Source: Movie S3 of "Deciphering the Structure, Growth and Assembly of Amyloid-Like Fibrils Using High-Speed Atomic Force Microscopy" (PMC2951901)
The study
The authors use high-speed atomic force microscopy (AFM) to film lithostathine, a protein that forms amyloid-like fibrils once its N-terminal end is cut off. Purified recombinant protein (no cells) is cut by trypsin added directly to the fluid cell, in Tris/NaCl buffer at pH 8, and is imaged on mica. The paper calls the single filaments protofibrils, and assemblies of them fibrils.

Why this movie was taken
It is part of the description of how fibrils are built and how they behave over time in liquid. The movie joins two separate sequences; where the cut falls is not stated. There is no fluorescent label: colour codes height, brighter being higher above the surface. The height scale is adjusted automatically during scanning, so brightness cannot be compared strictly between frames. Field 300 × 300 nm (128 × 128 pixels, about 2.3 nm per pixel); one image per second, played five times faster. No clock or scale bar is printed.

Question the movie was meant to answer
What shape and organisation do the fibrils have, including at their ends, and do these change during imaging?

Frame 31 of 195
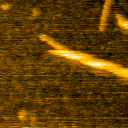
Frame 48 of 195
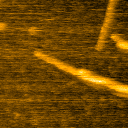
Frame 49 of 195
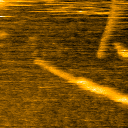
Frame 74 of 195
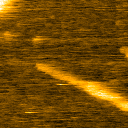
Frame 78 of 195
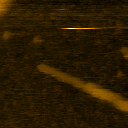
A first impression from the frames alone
The remaining partner ends on the opposite flank from the arm that was lost. Through frame 31 the lower arm of the fork lies on one side of the surviving protofibril. From about frame 45 to the cut, the broken end forms a knob on the other flank (clear in 48, 56, 67 and 79), while the survivor continues along the flank where the lost arm had been. If the stump belongs to the same partner, that partner changed sides along the shaft, which is more direct evidence for winding than height rises. It could also constrain handedness if the image orientation and which strand lies on top were known. The stump could instead be a third strand.

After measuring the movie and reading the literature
Broken strand's end follows its partner's helical twist
In one twisted two-strand protein fibril, the end of a strand that was losing length lay first on one side of the other strand, then on top of it, then on the opposite side, as expected for a left-handed two-strand rope.

Lithostathine protofibrils can pair into a twisted fibril. In the first sequence of Movie S3 one such fibril ends in a fork, and one arm is lost. The first reader noticed that the broken end then sits on the opposite flank. In this one fibril the pixels bear that out.

What cannot be tested comes first: there are no raw heights, no proof that the image is unmirrored, and no way to tell whether the tip caused the loss.

The arm to be lost lies below the other strand in 27 of 28 frames before the break. It shortens in frames 30-33. In frames 34-42 its end lies on top, where height jumps to almost two strands. From frame 43 the end is further back and bulges on the upper flank in 37 of 40 usable frames; two of the exceptions are misplaced ends and one, frame 65, is a real contrary frame.

The twist was already visible. Before the break the first crossing lies at 40-44 px from the survivor's tip, where the end is later seen on top. The bright ridge crosses from lower to upper flank in 32 of 35 frames at the first crossing and 68 of 74 at the second. The bare strand shows no such sense (22 of 50). A second, nearly perpendicular fibril has the same sense at 258 of 270 crossings, reversing between them. That makes a scanning artefact unlikely. A two-strand model gives the observed side if left-handed and the wrong side if right-handed or unwound, although it overestimates the bulge and expects a clearer bias in frames 34-42 than was found; a first version did not discriminate.

A third strand remains possible: a dim lower shoulder disappears as the end retreats. A similar tail was present before the break, and width suits two strands.

I withdraw an earlier inference that the crossings stay fixed. Without aligning on the shaft, the second crossing wanders between 65 and 72 px and the pre-break spacing falls from 31 to 24.5 px. Drift may explain this. I therefore cannot say whether the authors' 'slight helical unwinding' is right or wrong.

The paper already reports two left-handed wound protofibrils, and a single strand protruding from a helix. Remaining as new is a small detail: the end of a shortening strand seen on successive sides of its partner, which also shows which strand is on top. Movies S1 and S2 contain no comparable event in the frames viewed. The search found static intertwining and no filmed equivalent, within open papers only.

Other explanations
1. Third strand; lost arm and stump are different strands. For: a dim lower shoulder (0.5-0.6) at s 46-50 in frames 34-42 vanishes at 43 as the end retreats, and averaged height reaches 2.0 in 43-49. Against: width is 12-13 px, near the 11 expected for two side by side (one is 7 px); a similar lower tail of 0.5-0.6 exists before the break. Probability 0.08, not excluded.
2. Scan-direction artefact. Against: direction unchanged while the end went below, top, above; bare survivor shows no ridge sense, 22 of 50; a nearly perpendicular fibril has the same ridge sense, 258 of 270. For: sequence 2 does show a lower-right trailing skirt, which could bias flank edges there, but between crossings the sign reverses (16 of 275), as a helix requires. Probability 0.02.
3. Unwound strands, stacked and displaced by the tip. Against: crossings with the same sense existed before the break. Probability 0.03.
Cause of loss: tip force or spontaneous dissociation, not distinguishable here. The caption says that the tip swept away another protofibril in this sequence.

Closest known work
Nearest: PMC2951901 (source, opened): same left-handed two-strand helix and a protruding single strand; left as new is only that the end of the shortened strand lies below, on top, then above its partner. PMC11348146 (opened, passages): static AFM of insulin protofilaments intertwining into left-handed fibrils; different protein, no filmed loss of a strand in the passages read. PMC7352471 (opened, passages): high-speed AFM review, spiral and straight Abeta42 fibrils, cites the source for elongation and stacking; no such event in the passages read. PMC8657853 and PMC9005780: search openings only, not opened (chemical disaggregation to protofilaments; AFM of single helical filaments).

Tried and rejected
WITHDRAWN: my earlier claim that the crossings do not move, and hence that the caption's unwinding is really only strand loss. Without registration on the shaft, the second crossing has medians 72.0, 65.5, 66.5, 65.0, 68.0, 71.0 px across frame groups 8-22 to 61-84, and the spacing before the break goes from 31 px (first 8 frames) to 24.5 px (last 8 frames up to 31). The fixed spacing of 26-28 px in a check came from averages aligned on the second crossing, so it was partly imposed. The per-frame median is 29.5 px (69 nm, IQR 58-77). Drift error of a few px could explain this; neither constancy nor unwinding is shown.
After frame 43 the first-crossing search window holds the stump, so its ridge slope there (3 of 7, 6 of 9, 17 of 23) is not a crossing measurement and is not counted.
Tip-only alignment mixed frames before and after the survivor's own shortening. Single-frame straightening of sequence 2 was unclear; per-frame counts settled it. The discreteness of the retreat was not tested beyond group medians.

